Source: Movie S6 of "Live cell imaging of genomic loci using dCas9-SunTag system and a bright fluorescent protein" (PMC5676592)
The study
The authors label chosen genomic loci in living human HEK293T cells. Nuclease-dead Cas9 carrying 24 copies of the GCN4 peptide (dCas9-SunTag) is guided to DNA by an sgRNA; an antibody fragment (scFv-GCN4) fused to a fluorescent protein binds the peptides. They compare three fluorescent tags: sfGFP, mNeonGreen and three tandem mNeonGreens (3XmNeonGreen).

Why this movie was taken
It is one of three time-series (S4 to S6), one per tag, used for single-particle tracking of telomeres. By file order this is the 3XmNeonGreen one; no label in the frames confirms it. The cells received a telomere-targeting sgRNA. Green is the scFv-GCN4 fluorescent protein: foci mark labelled telomeres, and unbound protein can give diffuse signal. Single panel, one nucleus, 25 frames. Frame interval and scale are not stated, and there is no printed clock or scale bar. Whether each frame is a Z-projection is not stated for the movie.

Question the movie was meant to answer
How do labelled telomeres behave over time inside the nucleus of a living cell?

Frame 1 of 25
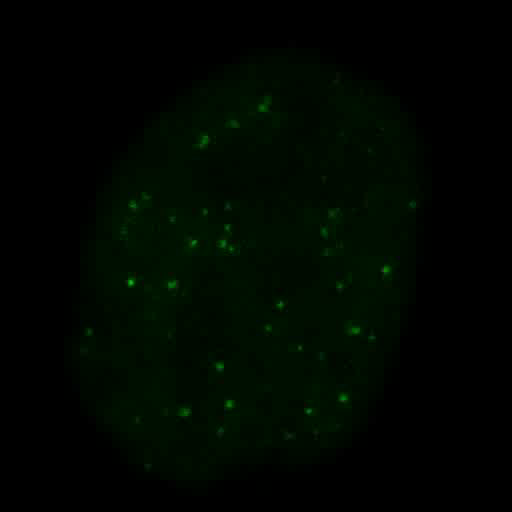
This HEK293T nucleus is in interphase, with its chromosomes decondensed and their telomeres scattered through the interior and near the edge. Human telomeres are long arrays of TTAGGG repeats, capped by shelterin, so one sgRNA can seat many dCas9-SunTag molecules on a single chromosome end. Each dCas9 offers 24 GCN4 peptides to the fluorescent scFv, so a telomere gathers enough fluorophore to stand out from unbound antibody.

Here roughly 40 foci are distinguishable above a faint haze that fills an oval and stops at its edge, as expected if free scFv is mostly held inside the nucleus. Darker patches in the haze could be nucleoli, though the signal is too weak to be sure. HEK293T cells typically carry more than 60 chromosomes, hence over 120 ends, so many telomeres are probably out of focus, too weakly labelled or merged. The foci differ in brightness, which could reflect repeat length, dCas9 occupancy or depth. Several lie close together, but one frame cannot tell physical association from chance proximity.

The series will test how these ends move. In other work, interphase telomeres mostly jiggle within small territories, constrained by the chromatin fibre they terminate, while whole-nucleus drift shifts all of them together.

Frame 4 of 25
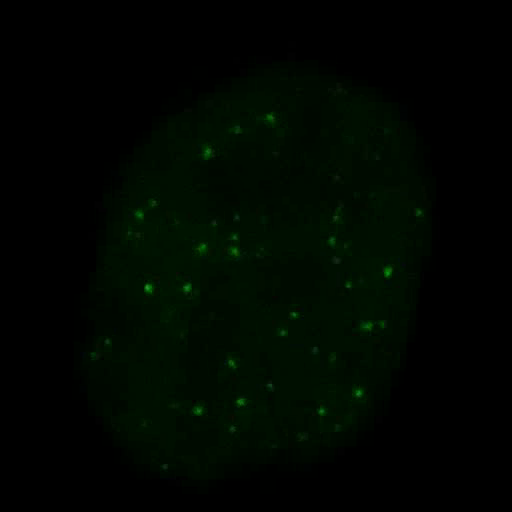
The nucleus is moving as a body and carrying its telomeres with it, while individual chromosome ends shift slightly relative to their neighbours. Nearly all traceable foci share a sideways drift, but unequally: telomeres at the top move least sideways and also descend, upper-right ones shift little, and those along the left edge and in the lower half move furthest sideways and hardly rise. The nuclear footprint also shrinks by about 4%. Stage drift alone would shift all foci equally and leave the outline unchanged, so the nucleus is probably also tilting or deforming a little, perhaps with a slight turn, as cytoskeletal forces on its envelope could cause.

Against that shared motion, two telomeres near the nuclear centre separate by frame 2, close up by frame 3, then change little. This fits local jiggling on a chromatin tether, though uneven deformation could contribute. The close pair in the upper-left interior becomes a single unresolved focus by frame 3; overlap in projection is as likely as contact. A focus emerging in the lower interior from frame 2 is probably a telomere entering the focal plane, since new dCas9 loading this abruptly seems less likely.

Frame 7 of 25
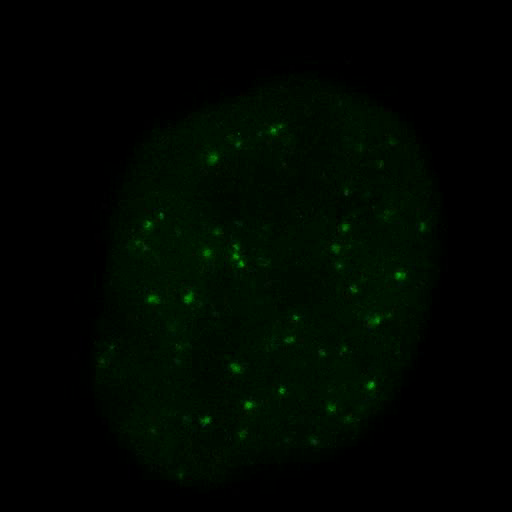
The nucleus keeps turning and also changes shape, with its telomeres following. Between frames 4 and 7, telomeres on the left descend, those at the lower right rise, and those at the bottom shift furthest sideways, which suggests a small in-plane rotation. Yet telomeres at the upper right descend too, converging on the rising ones below. Rigid rotation cannot do that, so the nucleus is probably also tilting or being squeezed by the cytoskeleton. Motion is uneven: many foci nearly pause between frames 5 and 6, then shift together by frame 7.

Two bright foci resolve into pairs. The lower focus of a close pair left of centre elongates in frame 5 and leaves three distinct telomeres by frame 7, and the brightest focus at the top gains a separate neighbour. This supports the earlier suspicion that some foci are merged ends. They could be different chromosomes that overlapped in projection, or replicated sister telomeres. Short-range separation like this is consistent with tethered chromatin jiggling, though tilt could contribute.

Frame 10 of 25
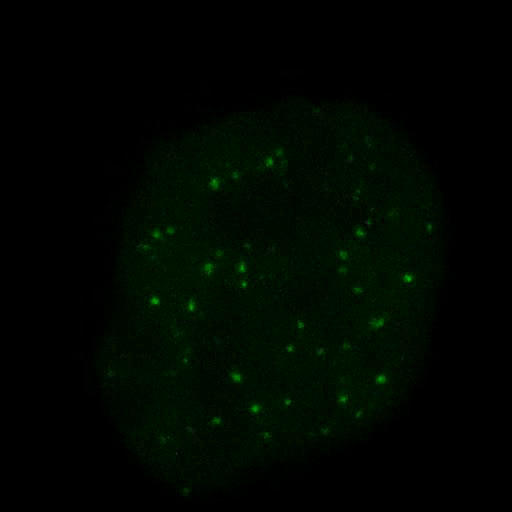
The nucleus keeps shortening from its upper end while turning slowly, and its footprint shrinks by about 5%. Telomeres near the top descend in every frame and end up several times further down than those at mid-height, the upper boundary of the haze retreats with them, and lower-right telomeres rise. Such graded displacement again points to cytoskeletal squeezing or out-of-plane tilt; one projected view cannot separate them.

Local chromatin motion is clearest in the trio left of centre. Its lowest telomere draws away from the middle one, mostly in frame 9, widening the gap about 1.7-fold, while the upper two blur into one elongated focus by frame 10. Because surrounding chromatin is crowding together along this same axis, uniform squeezing cannot explain the widening gap; independent movement, or different depths during tilt, could. The trio is therefore probably at least partly a chance cluster. The upper-left pair swings steeper by frame 9, then back past its starting angle by frame 10, as expected for tethered chromosome ends. Most foci persist, so labelling appears stable.

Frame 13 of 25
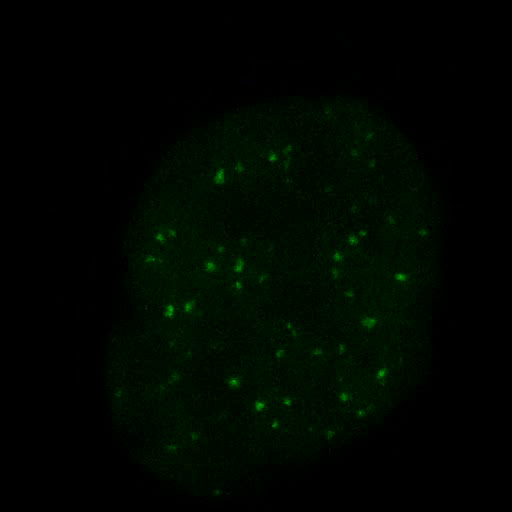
The nucleus stops shortening and now mostly narrows: telomeres along its left side move inward while many on the right move the opposite way. The upper-left group, which had been descending, pauses and then rises from frame 12. The earlier squeeze or tilt was therefore at least partly reversible, which suits an elastic nucleus under fluctuating cytoskeletal forces, though tilt is still possible.

The clearest local change is near the left edge, where a bright telomere closes just over half the gap to its inner neighbour. The inner one barely moves, and a shallow dent already present in the nuclear border beside the outer one deepens, so deformation probably pushes the outer telomere, rather than the two attracting each other. Below the centre, one focus resolves into two weak ones by frame 13, again suggesting overlapping ends or sister telomeres.

A telomere in the lower interior fades from frame 11 and is lost by frame 13 while its neighbours stay bright. It has probably left the focal plane, since bleaching would dim them all.

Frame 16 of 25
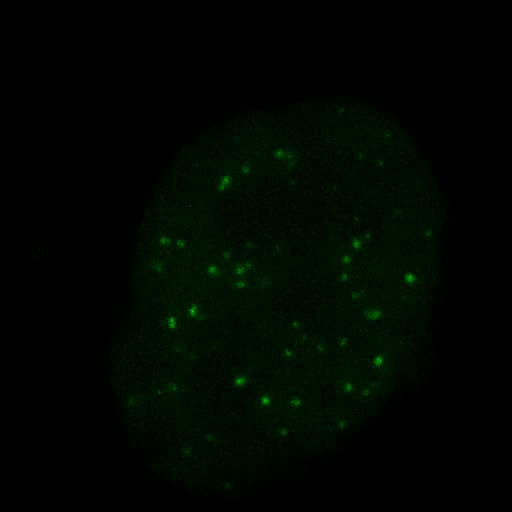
The nucleus resumes turning in its earlier sense while continuing to contract, its footprint falling by about another 5%. Telomeres on the left descend again, most lower-right ones rise, and those at the bottom move furthest sideways; the upper-left rise has ended. Several lower-right telomeres fall back slightly in frame 16, so the nucleus probably experiences fluctuating rather than steady forces.

Two neighbouring telomeres in the lower interior converge in frame 14, then separate beyond their starting distance by frame 16, while the upper-left pair widens and partly closes. In the left-of-centre trio, the gap that had grown now shrinks, and the merged upper two resolve again. Such back-and-forth suits tethered chromosome ends better than directed travel, though tilt may contribute. The trio's lowest telomere dims in frame 14 and recovers, pointing to depth change rather than bleaching.

At the left of the top group, one of the brightest foci resolves into a large and a small focus by frame 16, and the weak pair below the centre nearly doubles its spacing. Each could be two overlapping, independent ends or loosely joined sister telomeres.

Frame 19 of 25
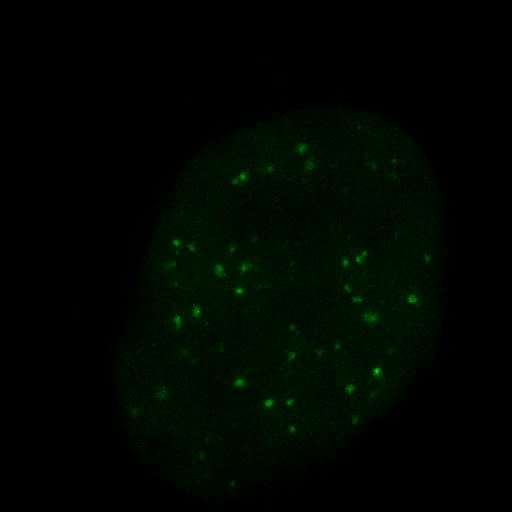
The nucleus stops its earlier turn and its upper part is pushed the other way. Telomeres at the top sweep sideways toward the right flank, while those along the right descend, most strongly near the edge. The lower interior barely shifts and the bottom does not counter-rotate, so the nucleus is shearing or tilting rather than spinning rigidly. The left flank moves inward mainly between frames 18 and 19. Fluctuating cytoskeletal forces could drive all this.

Telomeres also rearrange locally. Two neighbours near the left edge nearly double their spacing in frame 17, then return to about their original gap by frame 19, as elastic chromatin tethers would allow. At the top, the brightest telomere and its neighbour separate and swing by roughly 45 degrees, far more than the nucleus turns, indicating local motion or strong tilt. The trio's lowest telomere pulls away again after frame 17, while the lower-interior pair reconverges, strengthening the case for back-and-forth wandering over directed travel.

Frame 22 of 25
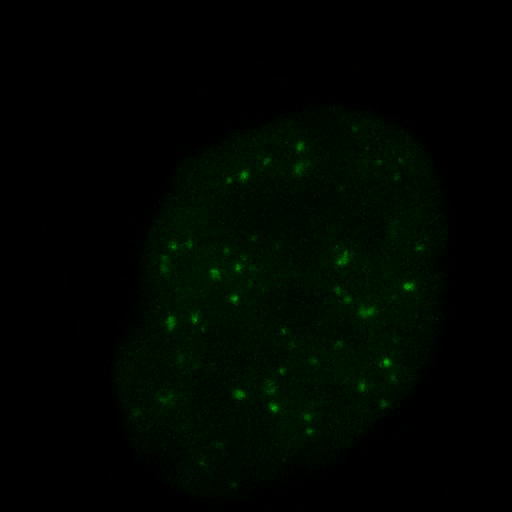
The nucleus swings back into its earlier turning sense: telomeres on the right flank rise, those on the left mostly descend, and the top group stops its rightward sweep and edges back. The lower-right telomeres shift much more than those at the bottom, the outermost furthest, and the nearby border moves outward. The footprint stops shrinking and regains about 1%, probably as fluctuating cytoskeletal forces let this flank relax.

Chromosome ends keep changing neighbours. In the lower interior, one telomere moves away from its inner neighbour until frame 21 while nearly halving its distance to the one below, arguing against a stable link to the former, though uneven stretching contributes. Just above, a telomere seems to hop by more than its own width in frame 20 while its neighbours barely move, although one end leaving focus as another enters could look the same. Right of centre, three telomeres line up by frame 21, then blur into one cluster in frame 22; overlap in projection suffices to explain this. Just below, a broad focus shows two lobes, consistent with overlapping or sister telomeres.

A diffuse focus emerges in the lower interior from frame 20, probably a telomere nearing the focal plane, as the new dCas9 loading alternative remains less likely.

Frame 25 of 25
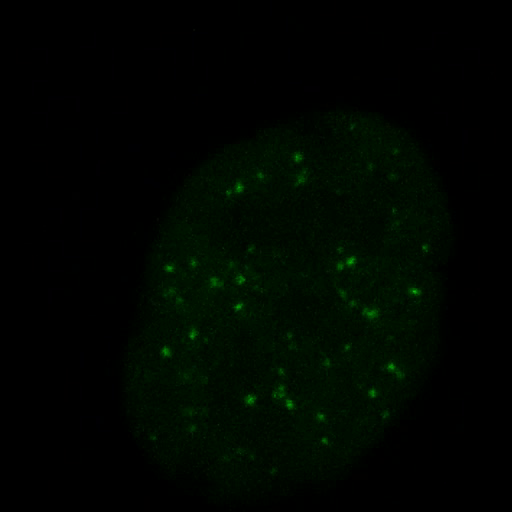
The nucleus keeps turning in its recent sense while also deforming: telomeres on the left descend, those at the bottom sweep furthest toward the right, and the top group edges back and descends. On the right flank lower telomeres sink slightly while upper ones mostly hold level, so the turn is not rigid and cytoskeletal forces or tilt probably still contribute.

Chromosome ends again part as readily as they meet. Right of centre, the blurred cluster resolves into three telomeres by frame 25, favouring overlap over lasting association. In the lower interior, the two that had drawn together separate to about 1.7 times their frame 22 spacing, and the nearby diffuse focus sharpens into several small spots, as if coming into focus. Near the left edge, the outer bright telomere drops abruptly in frame 25, widening its gap to the inner one by a third, after the border dent beside it has flattened.

Most foci remain bright, so dCas9-SunTag labelling persists to the end. Across the series the nucleus's shared shift, turn and stretch account for nearly nine tenths of the telomeres' squared displacement, but for only about half of it between successive frames. Chromosome ends therefore ride with the nucleus over long spans and wander locally over short ones; true diffusion requires removing the nuclear motion first.

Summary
This HEK293T nucleus carries dCas9-SunTag on its telomere repeats, where many scFv fusions gather so that chromosome ends outshine the unbound nuclear pool. About 40 foci are distinguishable, fewer than the ends expected, so some are probably merged, weak or out of focus. The whole nucleus moves and turns, taking its telomeres with it. Lines joining well-separated telomeres rotate by about 11 degrees (median) between frames 1 and 25, but anywhere from almost none to about 27, so the turn is not rigid. The nuclear footprint shrinks by about 18%, nearly all by frame 19: the upper end retreats until about frame 10, the nucleus narrows from then to about frame 19, and its top shears toward the right flank in frames 17 to 19. The area then stays nearly level while turning resumes. Cytoskeletal forces, tilt or loss of volume could cause this; none is labelled or measured. Meanwhile neighbouring telomeres part, meet and swing. Foci and haze do not dim overall, so labelling persists. Real times are unknown because the frame interval is not given.

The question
Partly answered. Labelled telomeres remain distinct and mostly traceable from frame 1 to frame 25. After the shared shift, turn and stretch are removed, about half of the squared displacement between successive frames remains as local motion (including localisation error), but only about an eighth over the whole series. Local motion goes back and forth: the lower-interior pair converges in frame 14, separates by frame 16 and partly reconverges by frame 19, while a blurred cluster of three in frame 22 resolves by frame 25. Relative movement of close neighbours keeps growing with elapsed frames, somewhat less than in proportion, and reaches no plateau, so confinement is not shown here; nuclear deformation adds to that growth. In other work, telomeres in HEK293T cells move subdiffusively (PMC6225728). The movie cannot give diffusion rates, because interval and scale are missing and depth changes are hidden. One nucleus also cannot show how typical this is, or compare the three tags.

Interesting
First, the nucleus loses about 18% of its footprint without its foci or haze dimming overall. In the companion series the mNeonGreen nucleus holds its area to within about 2% and the sfGFP one loses about 5%, so shrinkage is not inherent to the imaging, although intervals may differ. Tilt, rounding up or light stress are all possible; z-stacks measuring volume, at two light doses, would separate them. A shallow dent in the left border also deepens by frame 13 as a bright outer telomere approaches its inner neighbour, then flattens by frame 25 as the gap partly reopens. Deformation of the envelope may move peripheral chromatin; I am moderately sure. A lamin marker in 3D would test this.

Second, a broad focus on the right stays wide throughout and shows two lobes in frame 22, and a bright focus at the left of the top group splits by frame 16 and stays split. These could be replicated sister telomeres or two chromosomes' ends; I am unsure which. A chromosome-specific subtelomeric label plus a PCNA marker for replication stage would distinguish them.

Third, a dim region below the top group stays nearly free of telomeres from frame 1 to frame 25. A nucleolus could exclude them and the scFv, but the haze is weak and confidence is low. A fibrillarin or nucleophosmin marker would show whether it is one, and z-stacks whether telomeres lie above or below.

